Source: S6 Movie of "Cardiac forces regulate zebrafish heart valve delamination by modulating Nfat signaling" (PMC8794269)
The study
The authors image the superior atrioventricular (AV) valve in living zebrafish embryos, and alter heartbeat and blood flow to ask what mechanical forces do in valve formation.

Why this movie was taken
It compares two embryos operated on at 72 hours postfertilization (hpf) and imaged at 76 hpf. Left, "Sham": same surgery, but the bead stays in the yolk, out of view. Right, "Occluded": a bead of roughly 30 µm sits in the ventricle (labelled "Bead") to obstruct flow. Green: membrane EGFP in endocardial cells (fli1a:Gal4ff;UAS:EGFP-CAAX). Magenta: BODIPY TR Ceramide, in blood plasma, cardiac jelly and pericardial fluid. Single z-slice, spinning disk, 100 frames per second; the printed clock runs 0 to 520 ms, covering the cardiac cycle. Ventricle towards the left, atrium towards the right in each panel. The authors' cyan arrowhead marks a spot at the valve in the sham panel. Scale bar length is not given for the movie.

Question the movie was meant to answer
Do valve tissue and blood movement over a heartbeat differ between the sham and bead-inserted hearts, and if so how?

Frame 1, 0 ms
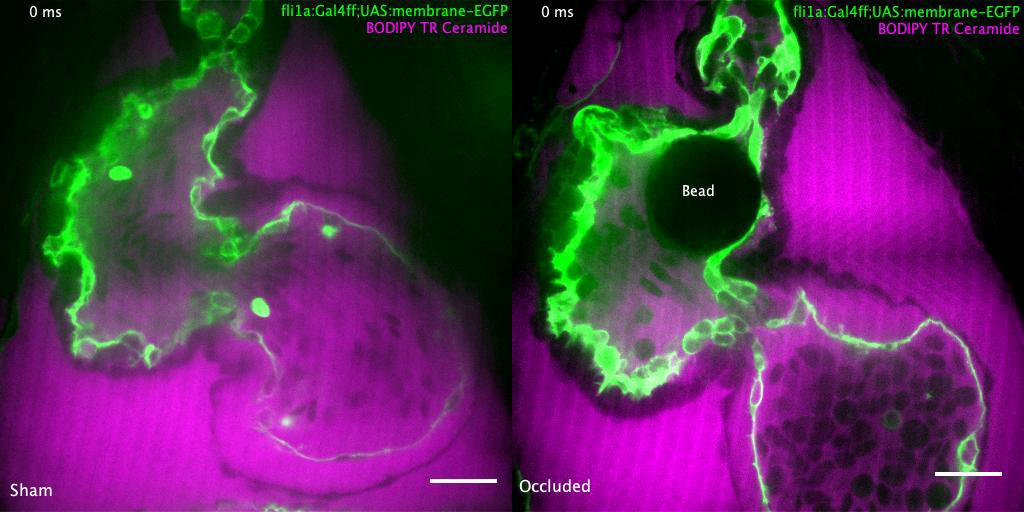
The two-chambered embryonic heart pumps blood from atrium to ventricle through the AV canal and then out through the outflow tract. EGFP outlines its inner lining, the endocardium. The unlabelled myocardium is the dark band outside it, and ceramide-stained cardiac jelly lies between the two. At the canal, clustered endocardial cells on opposite walls form the developing valve. In a normal beat, atrial contraction drives blood through the canal, then ventricular contraction ejects it while the valve tissue limits backflow. Blood drags on and stretches this tissue every beat, so the bead tests what happens when those forces change.

In the sham heart, the atrium is distended with a thin, smooth lining, and a plasma-filled gap separates the valve walls, so the atrium is probably full and about to contract or just starting to.

In the occluded heart, the bead is wedged against the ventricular wall between canal and outflow tract. Round, sharply resolved blood cells crowd the atrium, suggesting slow movement and pooling upstream, though one frame cannot prove it. Jelly widely separates the atrial roof's inward-bowed endocardium from its myocardium. The valve cells nearly meet, but the two hearts may be at different phases of the beat.

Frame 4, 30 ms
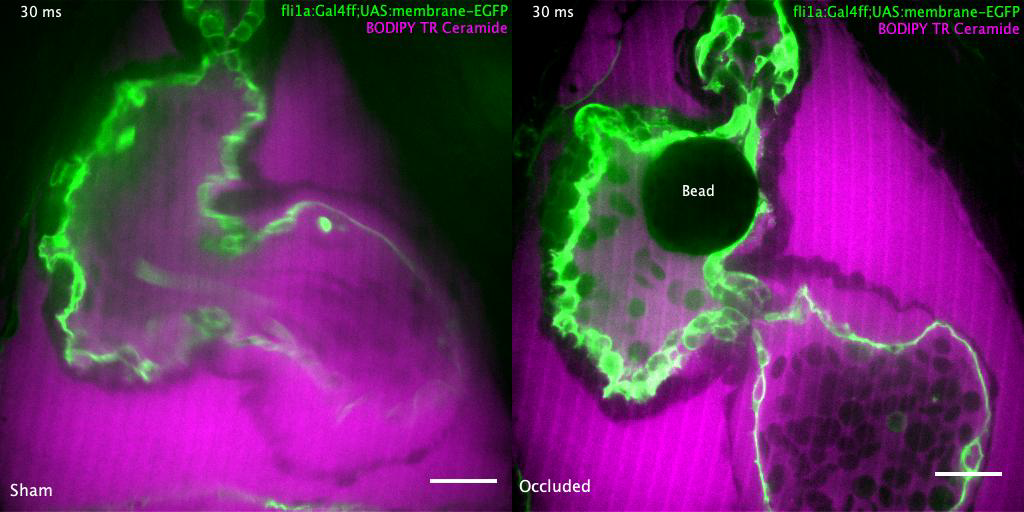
The sham atrium now contracts and drives blood through the open AV canal, confirming that it was full and about to fire. The atrial floor beside the canal sweeps inward within about 20 ms while the roof barely moves, so shortening is uneven in this plane. An EGFP-bright cell, probably a circulating blood cell, rounds the lower valve cells at 20 ms. By 30 ms a long streak, most likely the same cell, crosses into the ventricle, so flow accelerates sharply. The valve cells move apart and the ventricular wall beside the canal starts to shift outward, as expected if incoming blood is filling the chamber.

The occluded heart shows no comparable surge. Its ventricular floor starts to edge outward near 30 ms, probably the beginning of relaxation, and its blood cells shift a little. The valve walls stay in contact and atrial cells hold nearly the same positions. This strengthens the case for sluggish blood upstream, although its atrium may simply not have contracted yet.

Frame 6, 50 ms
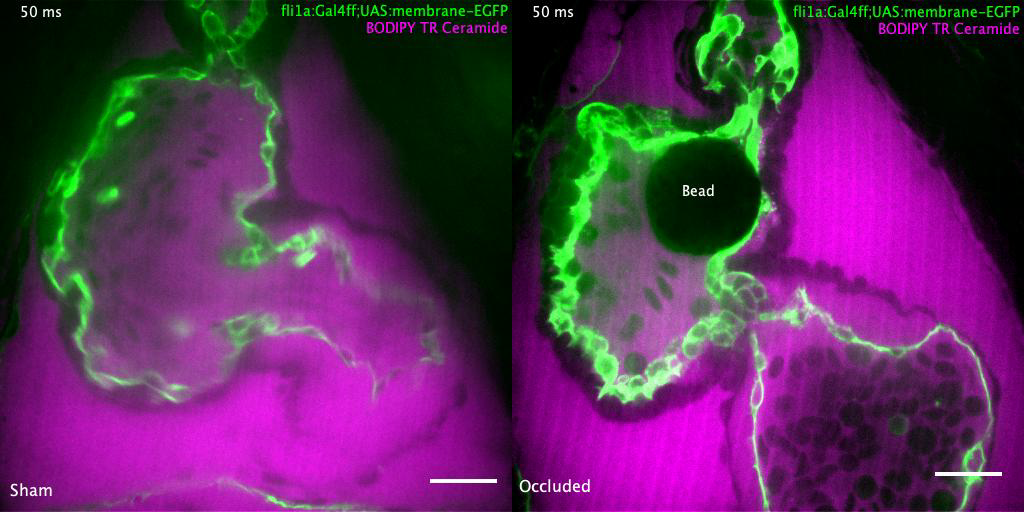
Atrial emptying in the sham heart is nearing its end, and its blood has stretched the ventricle. The atrial roof, nearly still earlier, now pulls inward, narrowing the chamber and buckling its endocardium, so contraction has spread beyond the floor. Meanwhile the ventricular lining loses its folds and bows outward, especially beside the canal, as expected of a wall being passively filled. Two EGFP-bright cells, probably circulating, appear near the far ventricular wall and shorten from a streak to compact shapes by 50 ms, suggesting that the inflow is slowing. The valve cells stay apart, leaving the canal open. A bright cell under the atrial roof moves only slightly, keeping close to the wall, so it may be slow-moving or attached.

The occluded ventricle is relaxing: its floor moves steadily outward and its blood cells, some elongated in a row, drift with it. Its atrial cells barely move, its lining does not buckle, and its valve walls remain in contact in this slice, so the chamber widens without any filling surge through the canal.

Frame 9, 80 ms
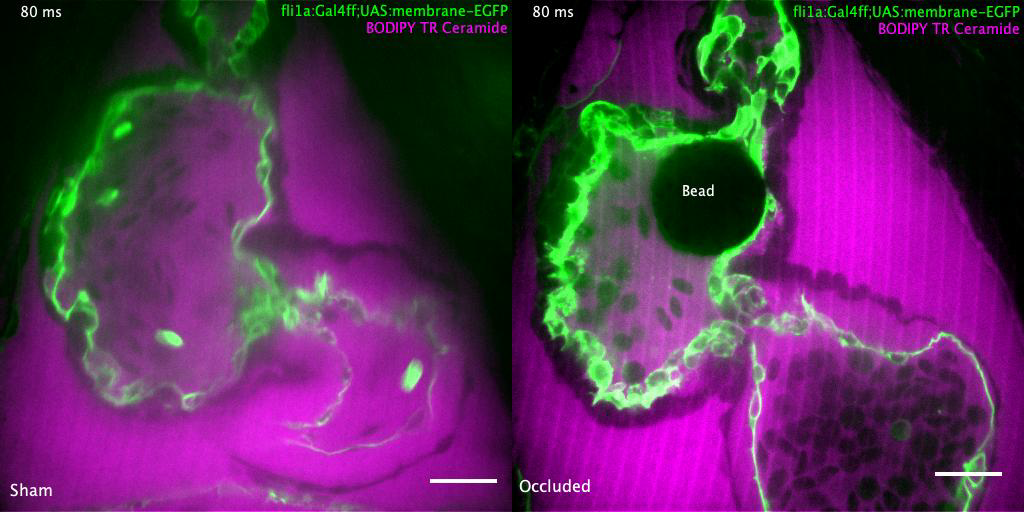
The sham heart closes its canal between filling and ejection. The upper valve cells swing across to meet the lower ones, so by 80 ms the EGFP-rich clusters touch and no plasma-filled channel remains in this slice. Contraction of the canal myocardium may squeeze the walls together, with reversing pressure pressing the tissue shut; the movie cannot separate the two. Ventricular blood cells hold nearly the same places from 60 to 70 ms, so inflow has stopped. At 80 ms some dark cells streak and the wall near the outflow tract shifts inward, possibly the onset of ejection. A bright cell appears in the emptied atrium as a blur, then sharpens, which hints at venous refilling. The cell under the atrial roof seems to leave the wall at 60 ms, so attachment now looks less likely.

The occluded ventricle keeps relaxing, its floor moving further outward and the bead shifting slightly with the wall, while its crowded atrial cells barely move. Its valve walls are still just touching at 80 ms, so the two hearts are out of phase: one canal has just shut while the other has not yet opened.

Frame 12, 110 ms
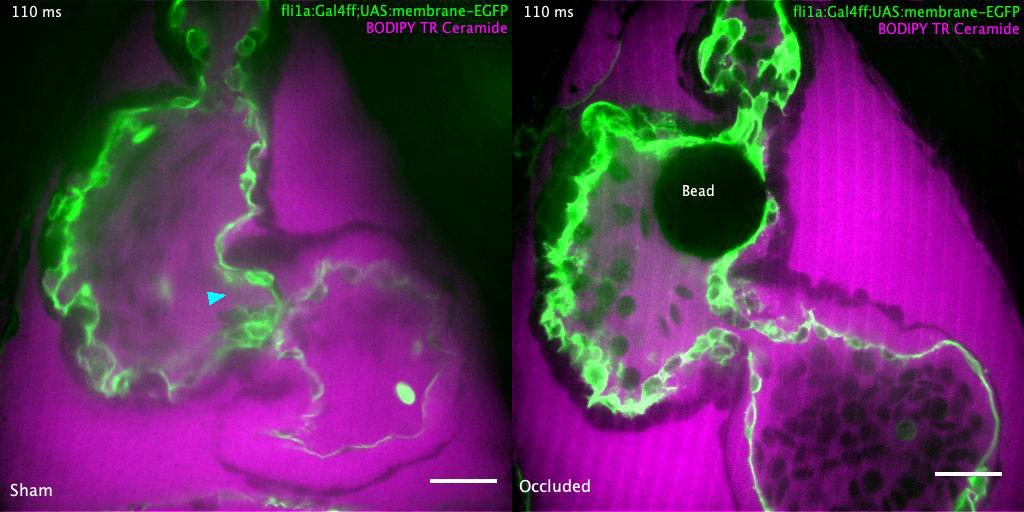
The sham ventricle is now ejecting blood while its valve resists backflow. The wall between outflow tract and canal moves inward and its endocardium buckles, while the outer wall moves less. The outflow neck widens, and circulating cells near it shift or blur along streaks leading toward it, supporting ejection onset at about 80 ms.

At the valve, the upper cells now form a thin sheet bowed toward the atrium and touching the lower cluster. Plasma fills a pocket on its ventricular side, just visible at 90 ms and marked by the arrowhead from 100 ms. Ventricular pressure probably fills this pocket and loads the sheet like a primitive leaflet, while contact at its atrial end keeps the canal sealed in this slice. The atrial floor moves back outward and another EGFP-bright cell enters the plane, so the atrium is relaxing and refilling.

In the occluded heart, the canal opens: from about 90 ms the valve walls part and a thin plasma-filled channel appears between them, probably as the relaxing ventricle and canal muscle release the tissue. Few blood cells cross, and no pocket forms. By 110 ms the crowded atrial cells begin to drift toward the roof and canal.

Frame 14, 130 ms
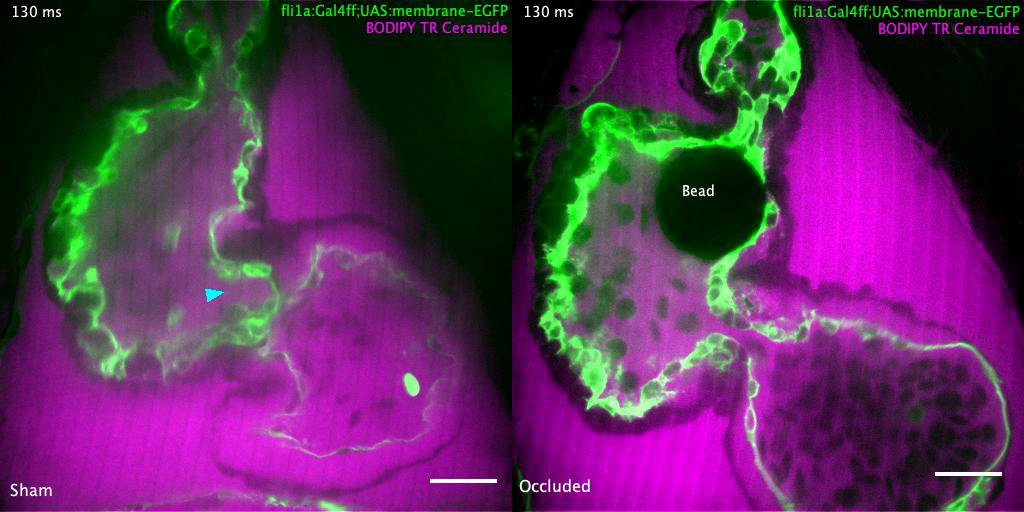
Ejection continues in the sham heart behind a canal that stays sealed in this slice. One blurred EGFP-bright cell in mid-ventricle advances steadily toward the outflow tract, and a second appears behind it near the lower valve cells. The outer wall, which had lagged, now moves inward, so contraction involves more of the chamber. The valve sheet stays curved toward the atrium with its plasma pocket open, probably held there by ventricular pressure. The atrial roof rises and unfolds as dark blood cells become visible below, so the atrium refills while the valve is shut.

In the occluded heart, the atrial roof's inward bow flattens outward, the far wall bulges, and the crowded cells move toward the roof and canal ever faster. Blood is therefore being pushed from the deep part of the atrium. Contraction starting at the venous end, outside this view, is a likely cause, though venous inflow could look similar. Reflux is unlikely, since the motion is toward the canal. The canal is already open and its gap widens, and the ventricle has largely relaxed.

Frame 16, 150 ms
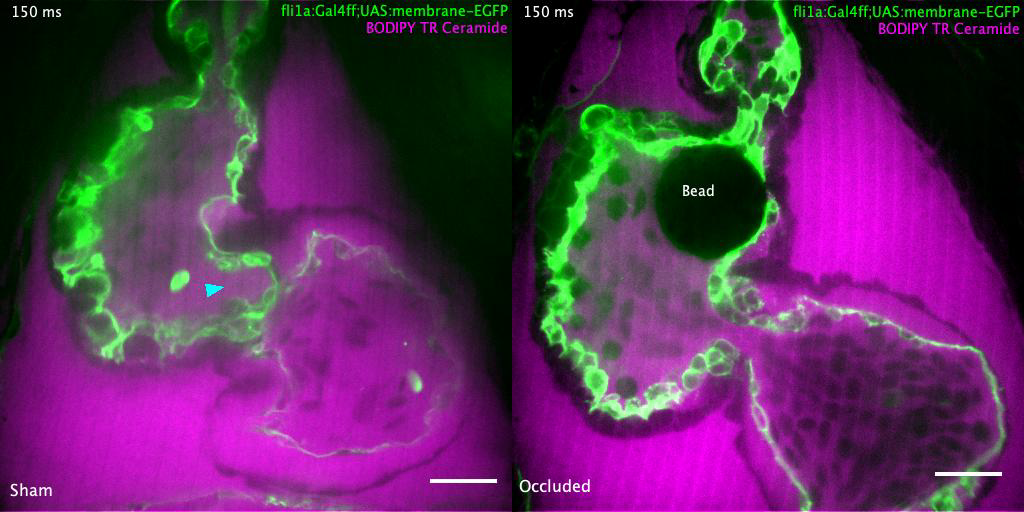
The occluded atrium now appears to contract. Its floor beside the canal moves inward, as in the sham atrium at 10–30 ms, while its roof near the canal lifts and the crowded blood cells pack into angular shapes. Rising pressure probably pushes the compliant roof outward and blood toward the canal, and the outward roof movement at 130 ms fits the start of the same contraction. The gap between the valve walls reaches nearly a third of the bead's width. Dark cells blur on its ventricular side, which suggests forward transfer, and the ventricular lining smooths and moves a little further outward, completing the widening that began before the atrium fired. The bead barely moves.

The sham ventricle keeps ejecting. The leading EGFP-bright cell moves toward the outflow tract and leaves the plane, and the one behind follows more slowly. As the wall shortens, the endocardium above the valve bulges inward and the ceramide-stained space beneath it widens, probably redistributed jelly. The valve sheet and its pocket hold their shape, and the atrial roof continues to rise with refilling.

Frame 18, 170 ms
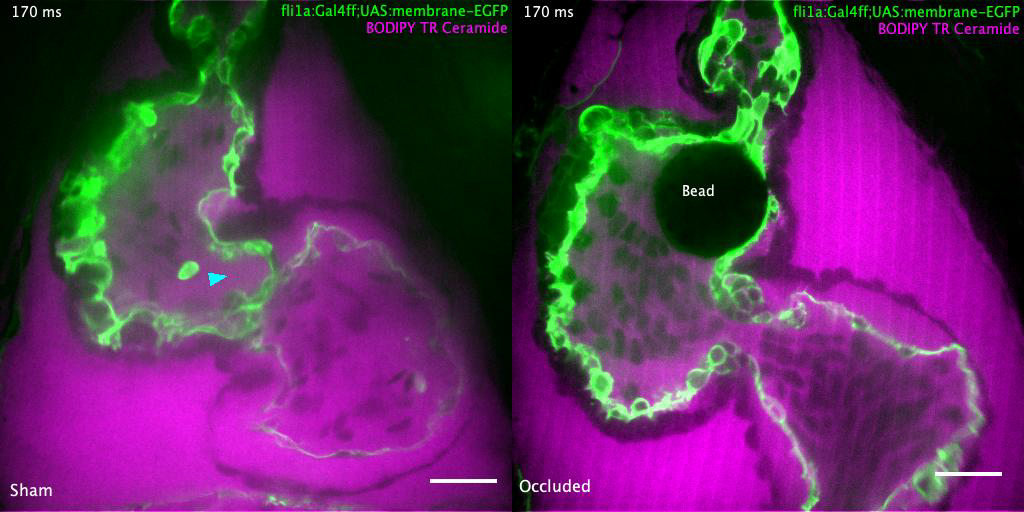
The occluded atrium is now clearly contracting and pushing blood through the canal, confirming the onset suggested at 150 ms. Contraction has spread from the floor to the roof and far wall: the far wall draws inward and its endocardium crinkles, while the roof lining pulls away from its myocardium over a wider jelly space. The packed blood cells stretch and blur into files, some converging on the canal, so the crowded blood is being moved. The canal stays open, and the ventricular cells move away from it and fill more of the space up to the bead, which shows forward filling. The bead and outer ventricular wall move little in this interval, because the chamber had already widened before and at the start of the atrial push.

The sham heart is probably near the end of ejection. Its mid-ventricular EGFP-bright cell drifts only slightly, dark cells become easier to resolve, and the wall has almost stopped moving. The valve sheet stays closed and its pocket open, suggesting that ventricular pressure still exceeds atrial pressure.

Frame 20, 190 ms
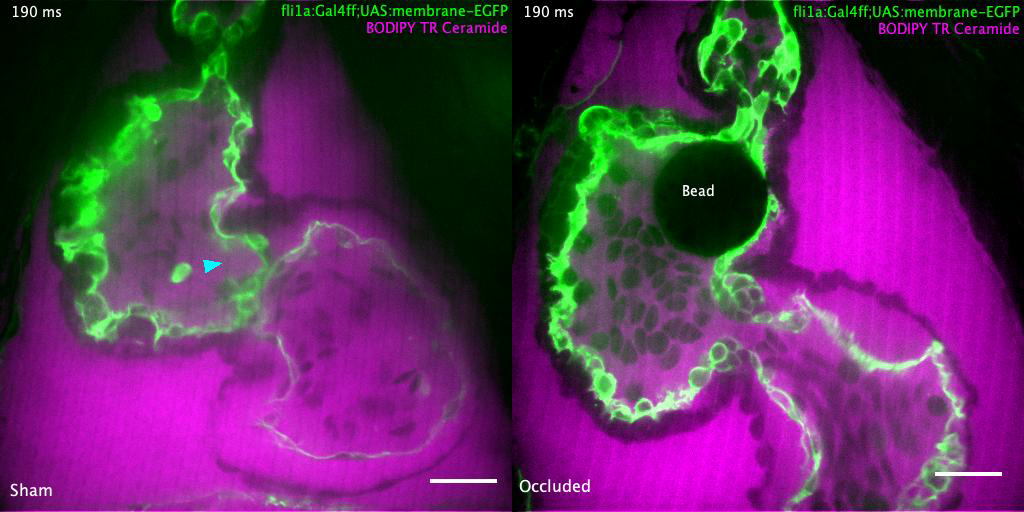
The occluded atrium keeps contracting, but less of that work now seems to reach the ventricle. Its far wall draws inward and crinkles, and its roof endocardium bows deeply into the lumen while the myocardium above moves much less. The jelly, nearly incompressible, probably bulges inward as the muscle shortens. Atrial blood cells blur into streaks along the chamber toward its far end, away from the canal; their direction is unresolved, but backflow toward the veins is possible. Meanwhile ventricular cells sharpen into closely packed ovals, so blood there is slowing. The canal passage stays open, and the bead and outer wall barely move, consistent with resistance to further filling.

The sham ventricle appears to pass from ejection into early relaxation. The wall between outflow tract and canal moves back outward, its endocardial bulge shrinks, and the outflow neck narrows. The valve sheet shortens and its pocket gets smaller, probably as ventricular pressure falls, yet the valve cells still touch. The mid-ventricular EGFP-bright cell drifts slightly away from the valve.

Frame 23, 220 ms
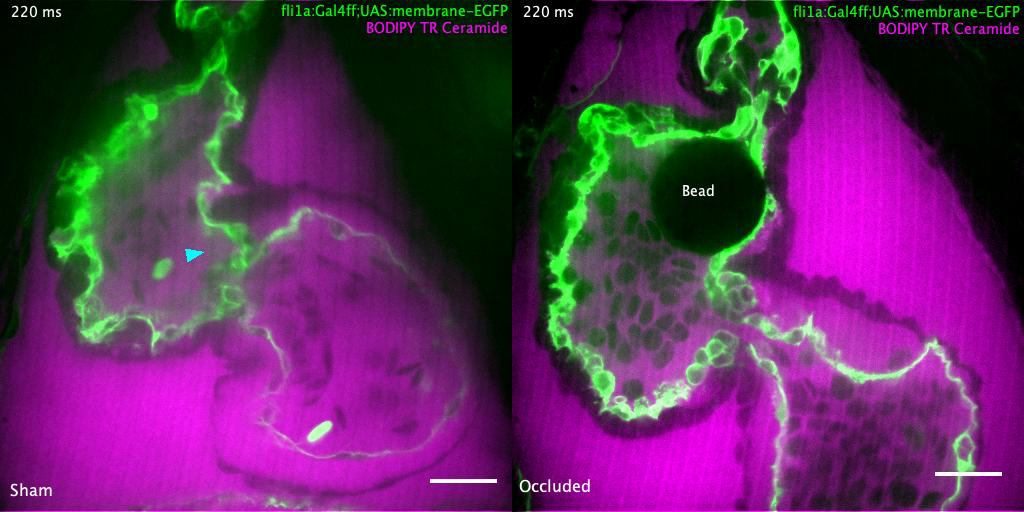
The occluded atrium now passes from contraction into relaxation. Its streaked blood cells sharpen into packed outlines by 210 ms as flow slows, and its floor lining moves outward and straightens, reopening the lumen. Crowded cells occupy the widened space, either new venous blood or blood returning from the far end. The roof endocardium stays bowed over thick jelly, so recovery is uneven. The canal passage narrows at its atrial end, yet no pocketed sheet forms, and I cannot confirm a complete seal. Bead and ventricular wall still barely move, with no strong ejection yet.

The sham atrium continues filling, its canal end advancing toward the ventricle as another EGFP-bright cell enters near the floor. Both ventricular walls and the mid-ventricular cell shift away from the atrium together, suggesting displacement plus relaxation; the outward wall movement at 190 ms was therefore weak evidence of relaxation by itself. The valve's pocket shrinks further while its cells remain in contact, consistent with falling ventricular pressure before the canal reopens.

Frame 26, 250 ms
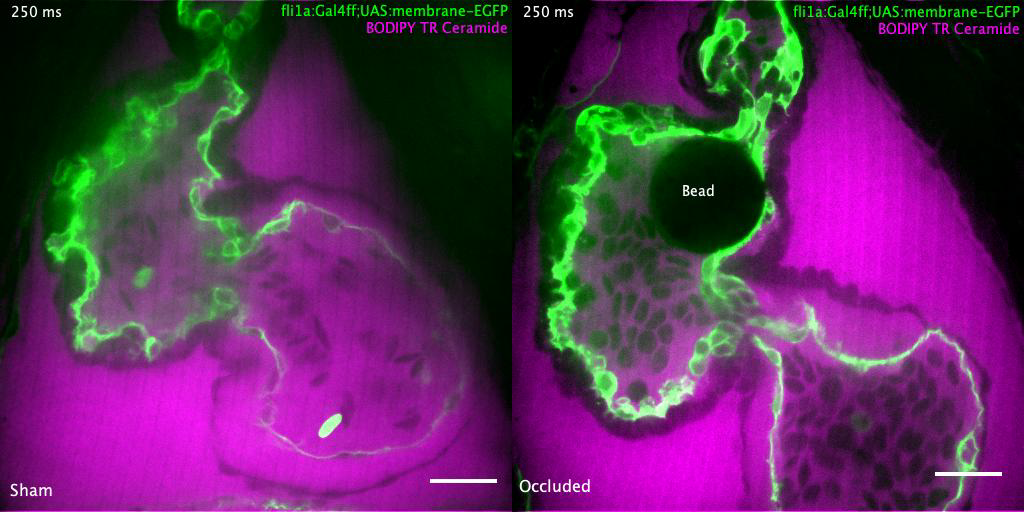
The sham valve begins to reopen. Its plasma pocket collapses and the upper and lower valve cells, which touched at 220 ms, separate, leaving a plasma-filled gap at 230 ms that persists to 250 ms. Ventricular pressure has probably fallen to atrial level or below, removing the load on the sheet, while the canal muscle relaxes. Blood cells stay sharp, with no inflow streak, and the atrium is still full, so opening precedes any strong atrial push. The mid-ventricular EGFP-bright cell drifts toward the outer wall, which also edges outward, consistent with relaxation and perhaps slow early filling.

The occluded canal closes just as ventricular contraction seems to start. From 240 ms the ventricular cells begin to move toward the canal, and the upper valve cells stretch toward the atrium until they meet the lower cluster by about 250 ms, closing the passage in this slice. Rising ventricular pressure may push the upper cells over, with canal muscle helping. Atrial cells shift and pack closer to the canal, but wall movement is still slight, so reflux remains a guess, and venous refilling could also crowd the atrium.

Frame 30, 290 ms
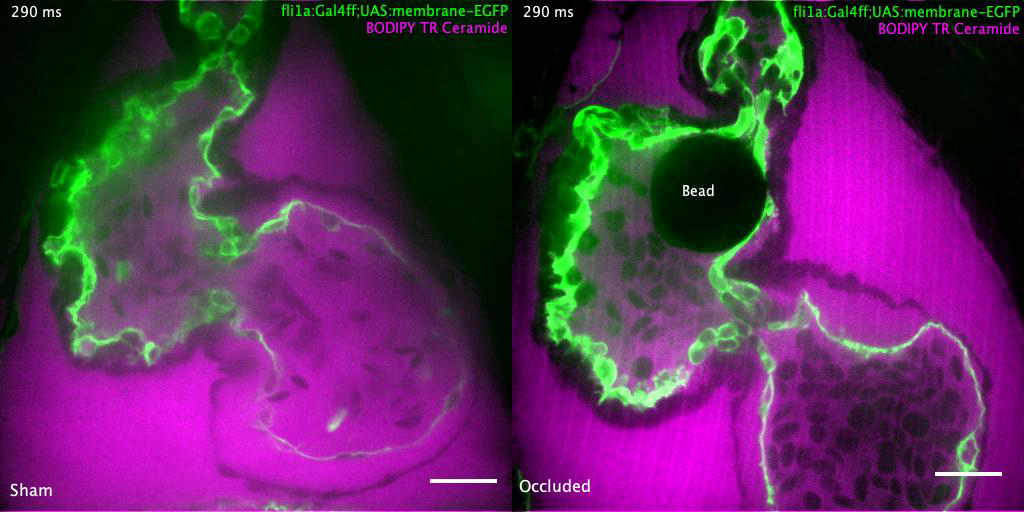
The occluded ventricle now contracts and drives its blood toward the canal, which strengthens the case for the onset I suggested at 250 ms. Its floor moves inward and the lining there looks more crumpled. Ventricular blood cells line up and travel toward the canal, faster each frame, smear into a fan of streaks converging on it at 280 ms, then sharpen by 290 ms with fewer cells left beside it. The valve walls are in contact throughout in this slice, with the upper cells drawn out toward the atrium but no pocketed sheet. Yet the cells leave, so the closure probably leaks outside this slice. Cells deeper in the packed atrium drift slightly away from the canal at 280 ms. With the bead near the outflow tract, reflux is now the likelier reading, though no single cell can be followed across and some may leave past the bead.

The sham heart is nearly at rest, with full chambers, an open canal and sharp blood cells. Its mid-ventricular EGFP-bright cell drifts slightly away from the valve, so any filling is slow. This resembles the state at 0 ms, so the next atrial contraction is probably close.

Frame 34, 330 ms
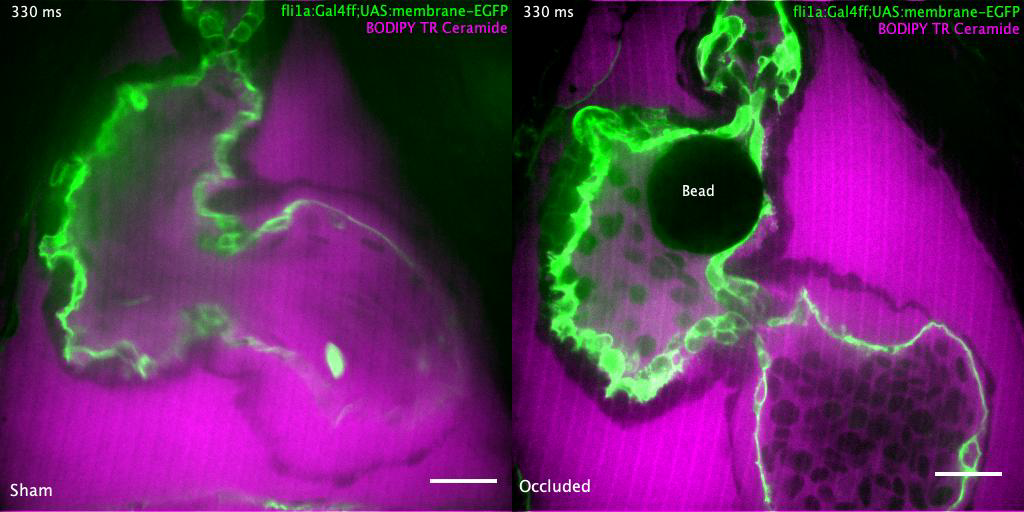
The sham atrium fires again, as predicted at 290 ms, and refills the ventricle through an already open canal. At 300–310 ms blood cells are still mostly sharp. At 320 ms the atrial floor beside the canal begins to sweep inward, and by 330 ms it has moved well in, while the roof barely shifts, the same uneven start as at 10–20 ms. Cells smear across the canal, an EGFP-bright one streaks in the ventricle, and the ventricular lining begins to move outward. The repeat gives a cycle of roughly 300 ms, about 200 beats per minute.

The occluded ventricle completes its contraction, and it is not feeble: since 250 ms its floor has risen by nearly half the bead's width, crumpling the lining, while the wall around the bead moves much less. Blood cells smear near the canal at 300 ms, some turn toward the bead, and those left become fewer, rounder and more widely spaced. The atrium remains packed, which fits reflux, but escape past the bead or out of plane could contribute. The valve walls remain in contact without forming a pocketed sheet.

